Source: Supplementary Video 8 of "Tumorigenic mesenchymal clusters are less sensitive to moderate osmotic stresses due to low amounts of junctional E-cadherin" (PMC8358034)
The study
The authors culture clusters of non-tumorigenic and tumorigenic cell lines on fibronectin-coated glass, apply moderate hyperosmotic stress by adding polyethylene glycol (PEG 300) to the medium, and measure cell migration, stiffness and volume. They also test what cell–cell junctions do in the response.

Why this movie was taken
It belongs to the EGTA experiments. Clusters of MCF-10A cells (non-tumorigenic human breast epithelial line) were treated with EGTA (5 mM), used to disrupt cell–cell junctions, and PEG 2.5% (v/v) was added to the medium. A companion movie shows EGTA alone. The grey/white signal is nuclei, labelled live with the DNA dye SiR-DNA and filmed with a 20x lens on a confocal microscope. The coloured squares and dotted traces appear to be overlays from the tracking software (Matlab CellTracker) marking tracked cells and their trajectories; they are not fluorescence. Single panel, 96 frames, stated total duration 8 h (about 5 min per frame if evenly spaced). No clock or scale bar is visible in the frames supplied.

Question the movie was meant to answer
How do MCF-10A cells move under osmotic stress when their cell–cell junctions have been targeted with EGTA?

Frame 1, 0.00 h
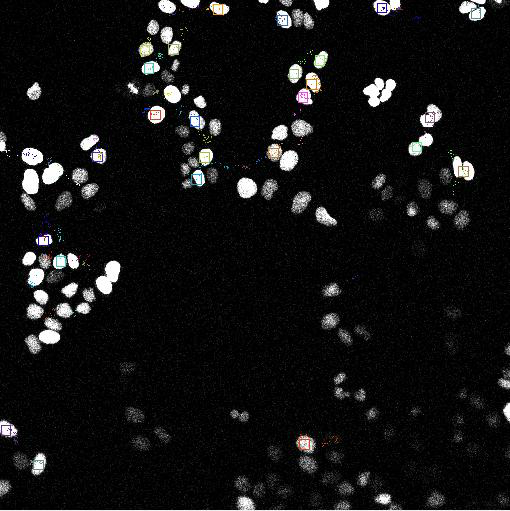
MCF-10A cells are breast epithelial cells that normally grow as cohesive islands. Integrins grip the fibronectin while E-cadherin, held in its adhesive shape by extracellular calcium, joins neighbours and couples their actin cortices, so that each cell's movement is constrained by the others. The experiment challenges both cell volume and cohesion. PEG 300 raises external osmolarity, drawing water out and crowding the cytoplasm and nucleus, while EGTA chelates the calcium that cadherins need. It should largely spare the magnesium that helps integrins bind, although adhesion to the matrix could also weaken. The question is whether osmotically stressed cells move differently once they can no longer pull on and steer one another.

At the start, the cells lie in loose, irregular groups and short chains, with scattered individuals and wide bare substrate available for migration. Many neighbouring nuclei are separated by gaps, which fits weakened cohesion, but SiR-DNA shows neither membranes nor cadherin, so junction loss cannot be confirmed. Most nuclei are smooth ovals, suggesting mainly intact interphase cells. One tight knot of small, bright bodies, in the upper part of the field, could be crowded nuclei or a dying cell's fragments. Nuclear brightness varies widely, probably through dye uptake, DNA content and focus. Track dots are already drawn, so they cannot yet be read as movement.

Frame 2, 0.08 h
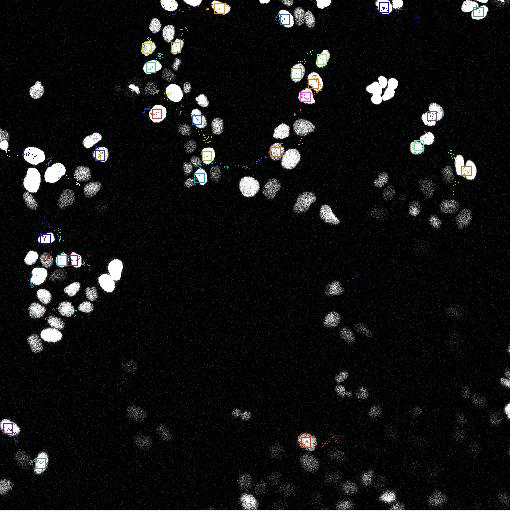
The cells barely rearranged in these five minutes. Nearly every nucleus, in groups and alone, moves by the same small amount in the same direction, so neighbours keep their spacing. Separate cells on bare fibronectin would be unlikely to step in unison, so this is almost certainly stage drift rather than collective migration, and it would add to the tracked paths unless subtracted.

Nuclei also keep their size and oval outlines. In other cells, water leaves within seconds to minutes of a hyperosmotic step, so most shrinkage may already have happened before filming, or it may be too small to see here; the time of PEG addition is not shown. Slower steps, such as rebuilding actin and turning over adhesions, would probably govern any later change in motility. No group visibly scatters, so weakened cadherin contacts, if present, have not yet produced dispersal. The bright knot stays together, its identity still unresolved.

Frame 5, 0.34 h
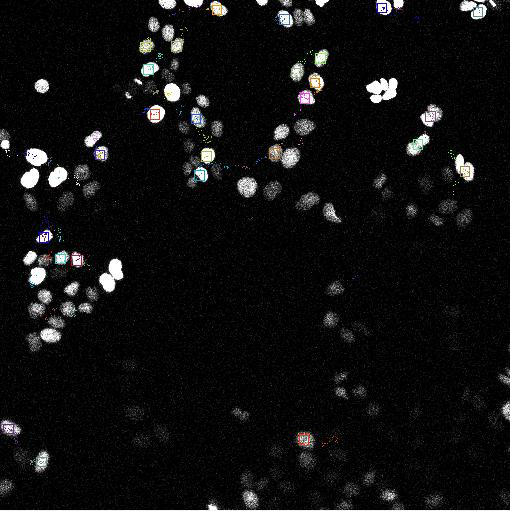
At least one MCF-10A cell enters anaphase, so its spindle and chromosome-separating machinery still work in these conditions. In the upper-left group, a small, dense bar of chromatin, probably a metaphase plate, holds together for most of the interval. It then becomes two short bars separated roughly at right angles to its long axis. That geometry favours sister chromatids being pulled to opposite poles over apoptotic fragmentation. The abruptness fits loss of cohesin holding the sisters together once the spindle checkpoint is satisfied, though cytokinesis is not visible.

Elsewhere the cells make only small, individual adjustments. In the large-nucleus group at the left, neighbours shift in different directions, which shared drift cannot explain and which suggests weak local movement or nuclear repositioning. No group disperses. Many nuclei dim without consistent shrinkage, so focus or bleaching is likelier than DNA loss, and a volume response remains unproven.

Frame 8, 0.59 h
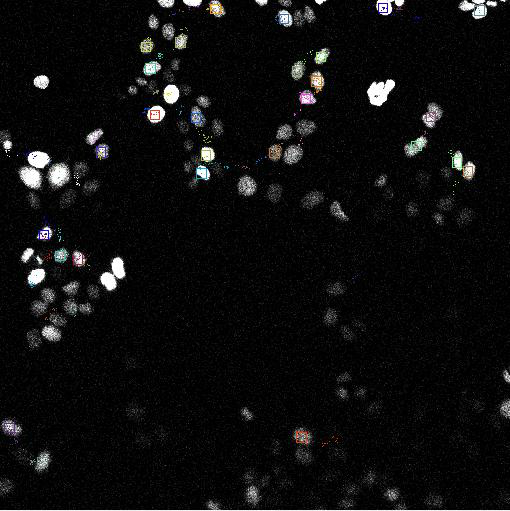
The dividing MCF-10A cell completes mitotic exit. Its two short chromatin bars become rounder, dimmer nuclei within about 15 minutes, as expected when Cdk1 activity falls, chromatin decondenses and nuclear envelopes reform. This strengthens the anaphase reading. In the cluster lower on the left, a dim oval nucleus condenses into a small, dense bar, probably another metaphase plate, although pyknosis is possible until it divides or fragments.

Two large, bright nuclei in the neighbouring group expand abruptly, one about five minutes after the other, and their edges turn diffuse while the third stays sharp. This opposes osmotic shrinkage. Mitotic rounding would do it: a cell entering mitosis loosens its matrix grip and rounds up, lifting its chromosomes above the focal plane so that they blur. A dying nucleus losing its envelope could look similar, and only sister separation or fragmentation would decide.

The bright knot draws into one compact mass, suggesting that its bodies are physically linked, whether as attached cells or a dying cell's remains. Other cells shift only slightly and no cluster scatters, so EGTA has not yet produced visible dispersal.

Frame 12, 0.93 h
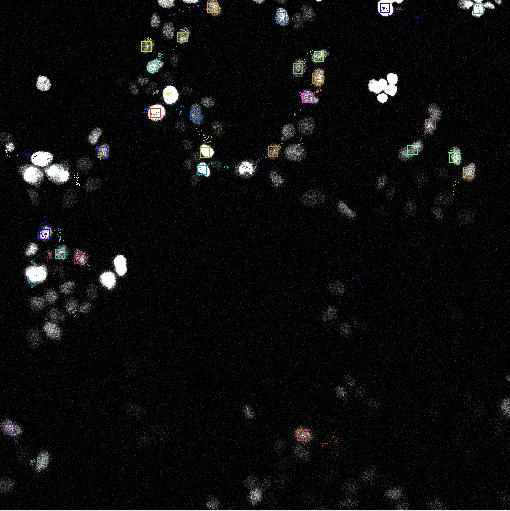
A large MCF-10A nucleus at the lower edge of the central chain condenses sharply within about five minutes, then forms a bright ring with a dark centre. Prometaphase or metaphase chromosomes viewed along the spindle axis would look like this, and the big nucleus beforehand fits G2, but apoptotic chromatin can also form rings; sister separation would settle it. As it condenses, it moves toward the chain by nearly a nuclear diameter, and its neighbour shifts the same way while most nearby nuclei barely move. Mitotic rounding and edge retraction could pull both inward, perhaps through a surviving contact.

One of the two diffuse nuclei in the left group draws out at 0.93 h, as a rounded mitotic cell would on starting to separate its sisters. A large nucleus in the lower-left cluster expands and blurs at 0.84 h, as those two did.

The bright knot opens over about 15 minutes into several small, smooth ovals, so its bodies are distinct, not fused. They are smaller than most interphase nuclei, which would fit small compacted cells or apoptotic fragments.

In the lower-left cluster, the small bar fades without a visible sister pair, so division there is unproven. The groups still do not disperse.

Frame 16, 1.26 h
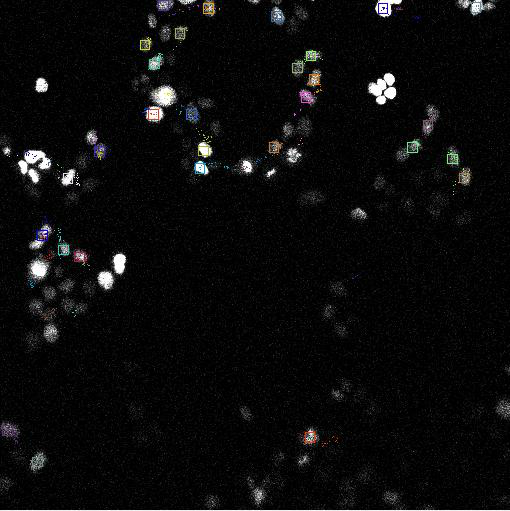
Two large, diffuse nuclei in the bright group at the left divide, so these were rounded MCF-10A cells in mitosis. The first separates into two bodies by about 1.01 h, one of which moves well clear of the group, and the second splits by about 1.09 h. The bodies are few, paired and similar in size, and they stay smooth, which favours sister separation over apoptotic fragmentation. From expansion to splitting takes about half an hour, so the spindle checkpoint is satisfied here without a long delay.

Two more cells near the central chain probably enter mitosis. Beside the earlier ring-shaped cell, one dim nucleus compacts into a short, dense bar by about 1.1 h, like a metaphase plate seen edge-on. By 1.26 h its neighbour has become bright and clumpy, as in prometaphase. The ring-shaped cell contracts without visible sister separation, so its anaphase remains unproven. The large nucleus above the central chain now expands and blurs, and so may be rounding for mitosis too.

One elongated cell below the chain rounds up its nucleus and shifts away from the group. The tracked cell near the bottom partly retraces its path, but no group disperses.

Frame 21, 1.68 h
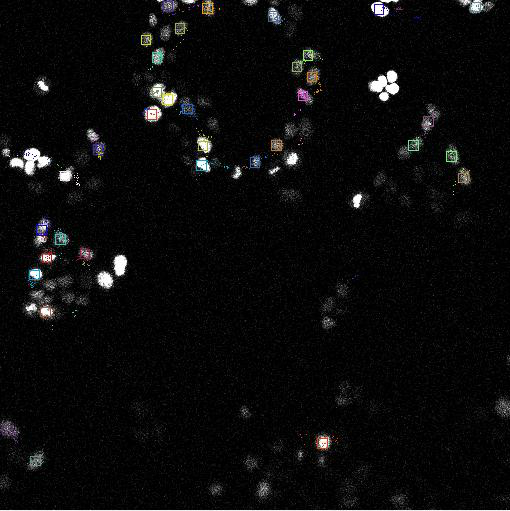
Several MCF-10A cells now divide, so stressed cells with probably weakened junctions can still complete chromosome segregation. The ring-shaped cell in the central chain splits by 1.35 h into two small chromatin masses that move apart, finally giving the sister separation that settles it as mitotic. Beside it, the plate-like bar persists for over half an hour without separating, perhaps still satisfying the spindle checkpoint, while the clumpy neighbour compacts.

Two more large, diffuse nuclei prove to be rounded mitotic cells. The one in the lower-left cluster resolves into two comparable nuclei that separate over about 10 minutes, and the one above the chain becomes a pair by 1.68 h.

The isolated cell below the chain condenses into a bar that changes orientation, possibly spindle rotation. Near the bottom, a small cell condenses and splits into two masses by 1.60 h. The tracked cell just above it brightens and rounds as it moves about two-thirds of a nuclear diameter, so this step may be mitotic rounding and recoil rather than crawling. No group disperses. Sister separation and rounding both add displacement that is not migration.

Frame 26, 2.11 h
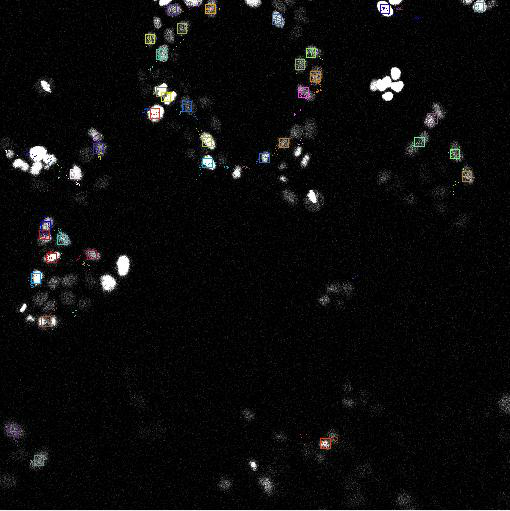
At least four MCF-10A cells segregate their chromosomes in this half hour, so hyperosmotic stress and EGTA are not blocking anaphase here. Beside the central chain, the long-lived plate finally separates by about 1.9 h, roughly 45 minutes after it formed, which supports a delayed but satisfied spindle checkpoint. Its compacted neighbour splits at about the same time. In the lower-left cluster one cell's chromatin passes from bar to ring to two bars, and the tracked cell beside it splits by 2.11 h. The rounded tracked cell near the bottom becomes a bright body with a fainter one beside it at 1.77 h, probably sisters at different heights.

The isolated mitotic cell below the chain travels about three nuclear diameters toward the chain, mostly between 1.77 and 2.02 h, and stops beside a dim nucleus with its plate intact. Rounded mitotic cells grip the substrate weakly, so recoil along retraction fibres or a surviving contact, perhaps helped by EGTA, seems likelier than crawling. The small central trio also regroups, with its lowest nucleus moving up toward the others. Cells are thus mobile, but the groups still have not scattered.

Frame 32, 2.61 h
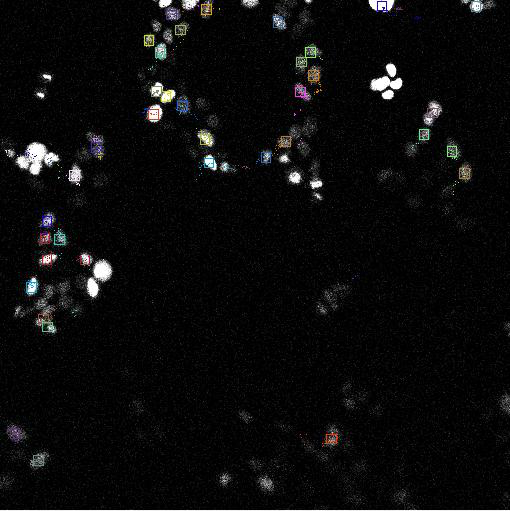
Two cells that reached metaphase at the edge of, or away from, the groups now enter anaphase, so MCF-10A cells segregate chromosomes here without close neighbours. The mitotic cell that travelled to the central chain splits its plate by about 2.5 h. The lone cell above the left group has held its plate for about an hour when it thickens at 2.53 h and shows two parallel bars at 2.61 h, consistent with a slow-to-satisfy checkpoint followed by abrupt cohesin cleavage. Beside the travelled cell, a dim nucleus condenses at about 2.3 h and passes through an open ring to a compact mass, as expected of prometaphase. Earlier sister pairs at the base of the lower-left cluster dim and round, probably decondensing.

In the left group, one bright nucleus blurs around 2.19 h, then stays enlarged and round through 2.61 h. This resembles the cells that rounded and divided here earlier, so it is probably in mitosis, though its sisters have not separated. The knot's bodies persist as smooth ovals, making intact clustered cells likelier than apoptotic fragments.

Two bright lower-left nuclei move inward about one nuclear diameter as the upper one enlarges and rounds. Mitotic rounding, residual contacts or matrix traction could do this; the groups still hold.

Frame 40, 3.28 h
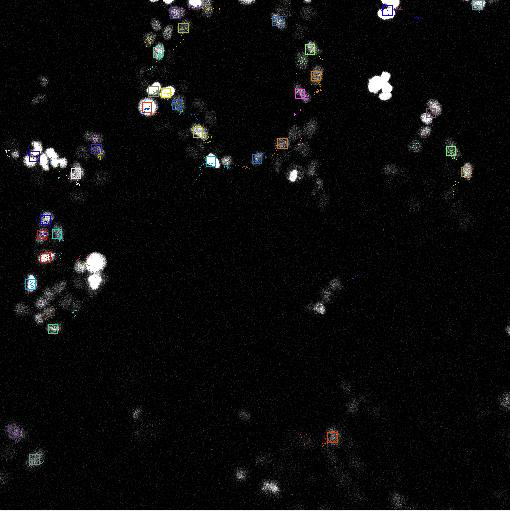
The MCF-10A cells that had entered anaphase now complete mitotic exit, and new divisions follow. The two bars above the left group become dim, rounded nuclei by about 2.95 h, and the pair beside the central chain also dims, as expected when chromatin decondenses. In the left group, the large round nucleus draws out at 2.69 h and is two bodies on opposite sides by 2.78 h, so it too was a rounded mitotic cell. The lowest cell of the small central trio condenses and by 2.86 h shows a bright bar with a fainter parallel one beside it, lying either side of its earlier position. That geometry fits anaphase with one sister out of focus, though the pair closes up again by about 3.2 h. Another nucleus, at the left end of the central chain, swells and rounds and may be next. The cell that condensed below the chain keeps its chromatin compact without separating.

The knot's bodies draw together abruptly by 2.86 h and stay packed, while the bright lower-left trio also tightens. This suggests residual contacts or shared matrix traction despite EGTA. One loose cell at the bottom drifts about one nuclear diameter, mostly after 3.03 h, probably by crawling. Single cells thus move modestly, but no group disperses.

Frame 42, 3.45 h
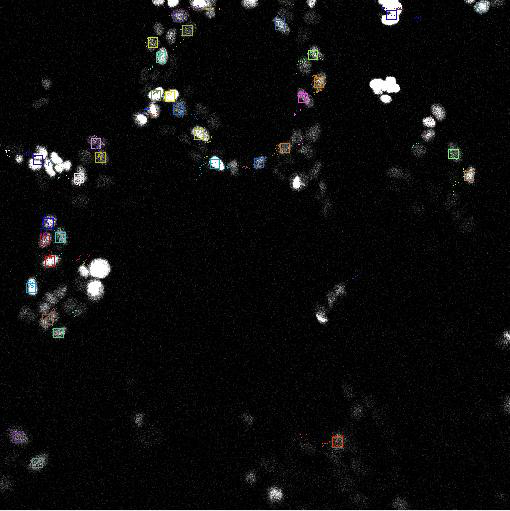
The swollen MCF-10A nucleus at the left end of the central chain was in mitosis, and the cell now separates its chromatin. By 3.37 h the single round body has become two smaller, bright masses, which are slightly farther apart by 3.45 h. This shows again that large, diffuse bright nuclei here can be rounded mitotic cells, although this appearance alone is not diagnostic. In the bright lower-left trio, the lower nucleus enlarges and becomes round, so it may be preparing to divide, or lifting as its cell rounds. The lowest cell of the small central trio now shows one compact bright oval, so its two chromatin bars have probably come to overlap.

The knot's bodies rearrange but stay touching, so they are mobile yet still attached or confined. After 3.37 h almost every nucleus shifts together, again most likely stage drift; beyond this, one loose cell at the bottom moves closer to its bright neighbour. No group disperses.

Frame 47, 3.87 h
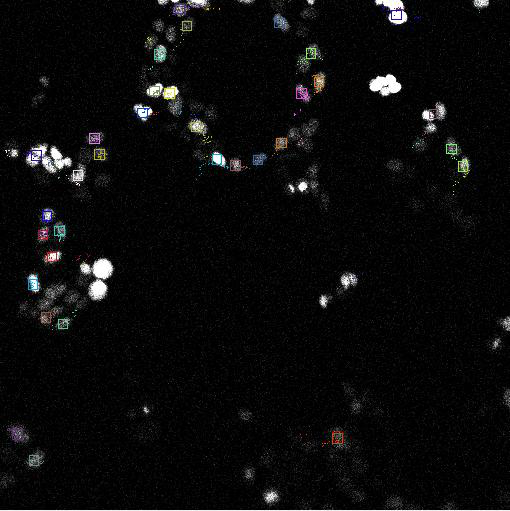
Another MCF-10A cell, just below the central chain, divides. Its compact bright chromatin becomes two-lobed at 3.79 h, then two separate small masses by 3.87 h, as expected of anaphase. It had condensed at about 2.3 h, so it spent roughly an hour and a half in mitosis, which suggests a spindle checkpoint that was slow to be satisfied. Chromosome segregation still succeeds nearly four hours into the movie.

In the lower left, a dim, loose nucleus gives way at 3.79 h to a small bright body with a fainter one about a nuclear diameter away. Anaphase with one sister out of focus would fit best, though no plate was seen beforehand.

In the small central trio, the two upper nuclei become rounder and brighter while the lowest, still one bright body, shifts upward beyond the small drift shared by the field. The upper cells may be rounding up, or entering mitosis.

Left of the central chain, the newly separated sister nuclei come back together by 3.54 h and stay in contact. Sisters commonly close up as the daughter cells spread again and remain joined by the midbody. The knot's bodies keep rearranging without parting, so adhesion or confinement persists there. The two large lower-left nuclei stay round and undivided, and no group scatters.

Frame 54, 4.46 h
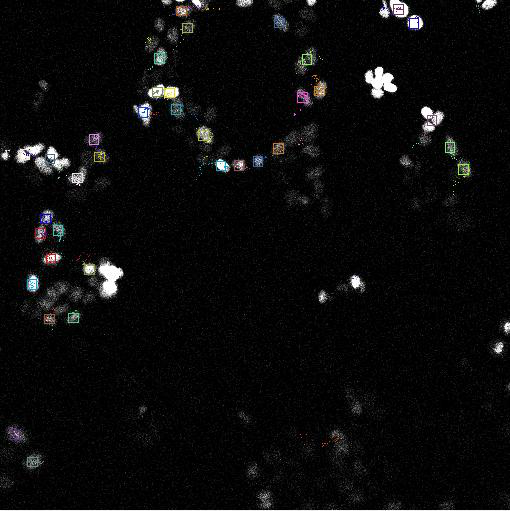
The two large, round nuclei in the bright lower-left trio change within one frame after about an hour of little change, and both MCF-10A cells are probably dividing. At 4.46 h the upper becomes several-lobed and the lower smaller and less regular. The upper had been round for about two hours, so a long-delayed checkpoint would fit, but overlapping lobes hide the sister pairs, and simultaneous change could mean both rounded cells settled back into focus.

A clearer division occurs near the bottom, where a bright nucleus that had compacted splits into two masses by 4.21 h, which dim by 4.46 h. The pair below the central chain dims into interphase-like nuclei by about 4.38 h, completing mitotic exit. The two loose lower-left bodies also dim, as decondensing sisters would.

The knot first compacts, then opens by 4.21 h into a rosette of smooth ovals touching at the centre. Cells sliding around a shared attachment would look like this, supporting intact, still adhering cells over apoptotic debris. In the group below it, nuclei brighten and tighten. At the upper edge, one bright cell moves outward about one nuclear diameter while touching its neighbour. Cells therefore rearrange locally, without scattering.

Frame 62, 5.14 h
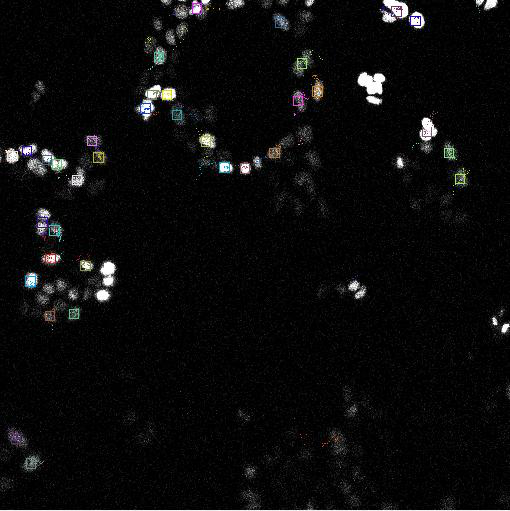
The MCF-10A group at the right behaves as a loosely linked unit. Its bright trio closes up, and the trio, the dim nucleus beside it and the two tracked cells below shift the same way by up to about half to one nuclear diameter. Lower-left cells move slightly the opposite way, so stage drift cannot explain this. Surviving contacts are one explanation; shared matrix traction is another. Beside this group, a dim nucleus becomes a small, bright, elongated body from about 4.8 h, probably mitotic condensation, though its sisters have not separated.

The knot closes by 4.80 h, leaving one flattened body at its edge, and then loosens again. That body could be a metaphase plate or a nucleus squeezed side-on. Repeated opening and closing again favours motile, attached cells.

The lobed lower-left nuclei stack into two bodies by 4.80 h, then resolve into three by 5.14 h, the lowest covering only about a third of the area of either round nucleus before the change. No other bright cell joins them, so smaller bodies in greater number support division of at least one of the two cells, with the products overlapping for a time. No group scatters.

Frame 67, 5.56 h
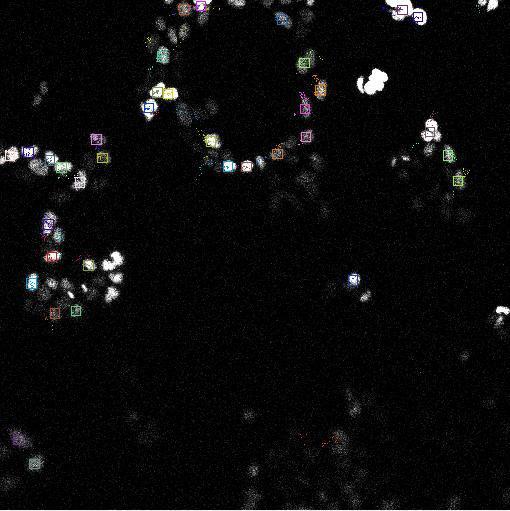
Two more MCF-10A cells segregate their chromosomes, so the division machinery still works after five and a half hours. In the lower-left cluster, a dim nucleus brightens and compacts by about 5.39 h, appears as two short bars at 5.47 h, and the bars are farther apart by 5.56 h, as expected of anaphase. Near the right-hand bright trio, the small condensed body splits into two masses on the same schedule, confirming it as mitotic.

In the bright lower-left group, the upper body becomes two touching lobes from about 5.31 h, making four small bodies where two large round nuclei stood an hour earlier. No condensed plate precedes the lobes, so overlapping daughters sliding apart fits better than a new anaphase, and it suggests that both round cells had divided.

The small central group loosens: its two bright nuclei, almost touching at 5.14 h, part by more than a nuclear diameter, mostly by 5.39 h. They were already distinct, so cell separation through a weakened contact is likelier than anaphase. The knot instead opens into a rosette and packs together again by 5.56 h. Cohesion therefore varies locally, and the larger groups still hold.

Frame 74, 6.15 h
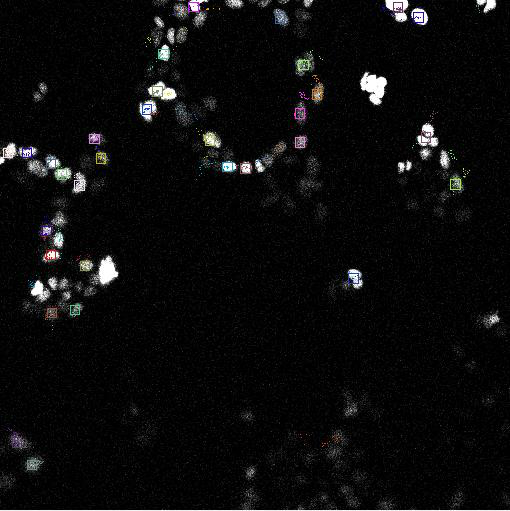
The bright lower-left cells gather into one compact aggregate. At 5.56 h they are separate bodies; the upper two press together first, the lower ones join by 5.89 h, and no boundaries remain visible by 6.06 h. This stepwise merging fits rounded, stacked cells drawn together by surviving contacts and actomyosin tension, as the knot seems to do. The bodies overlap in the image, so cell fusion need not be invoked.

In the small central group, the two cells that parted come back into contact by 5.89 h and stay together. My reading of separation through a weakened contact was therefore too strong: the cells may have remained tethered, or met again by migration.

Both anaphase pairs move toward mitotic exit, their bars becoming rounder; the lower-left sisters also dim, as decondensing chromatin would. At that cluster's outer edge, a nucleus shifts inward and becomes bright and irregular, from mitotic condensation or overlap with its neighbour. The cells thus regroup locally, and the larger groups still do not scatter.

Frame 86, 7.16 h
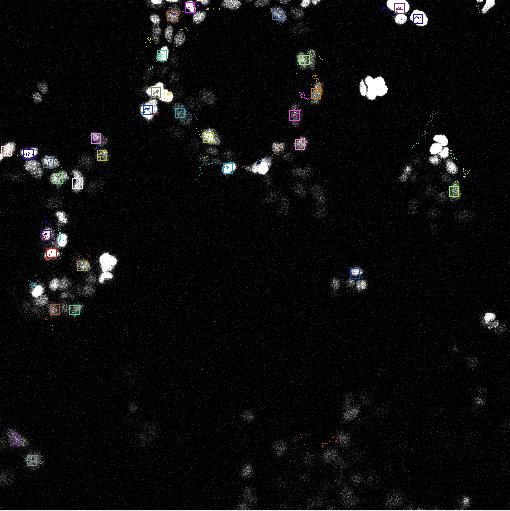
The MCF-10A cells keep exchanging contacts within their groups rather than scattering. In the central chain, one bright cell leaves its left-hand neighbour and moves along the chain over about 50 minutes, closing up with the cells to its right by 6.99 h and leaving a gap behind. One contact weakening while another shortens under actomyosin tension would explain this, though crawling would look similar.

The bright trio at the right becomes a rosette of at least four bodies by 6.65 h and shifts outward by about one nuclear diameter, with the elongated cell below it moving the same way. This again suggests coupling. Beside it, the anaphase sisters draw close and dim, consistent with mitotic exit.

Two bodies protrude from the knot at 6.32 h but are back in by 6.48 h. The lower-left aggregate separates into distinct bodies at 7.16 h, supporting overlap over fusion. The small central pair also parts again by 6.82 h, so its renewed contact was temporary. Cohesion looks weak and reversible, not absent.

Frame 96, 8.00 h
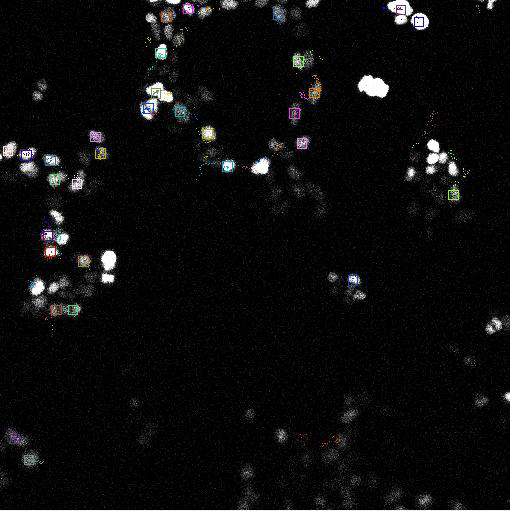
The MCF-10A cells end the movie still regrouping, with local loosening but no general scattering. The rosette at the right opens, mostly after 7.41 h, until its bright nuclei stand apart with gaps between them. Weaker contacts or spreading on fibronectin could do this. Beside it, the two sister nuclei from the earlier division draw together until they overlap as one small, bright oval, so daughter cells stay close for about two and a half hours despite EGTA. The small central group also spreads, as its lowest cell moves outward.

Elsewhere the cells stay packed. One body protrudes from the knot at 7.41 h and another at 7.83 h, and each is drawn back in, as surviving adhesion and cortical tension would allow. The upper lower-left bodies merge into one smooth oval by 7.75 h, probably by overlapping, while one body below separates.

Over eight hours, most tracked cells made short, confined movements, while divisions continued into the sixth hour. Cohesion therefore looks weak but persistent. Whether PEG restrained or promoted motility needs comparison with EGTA alone, and junction loss still needs a cadherin or membrane marker.

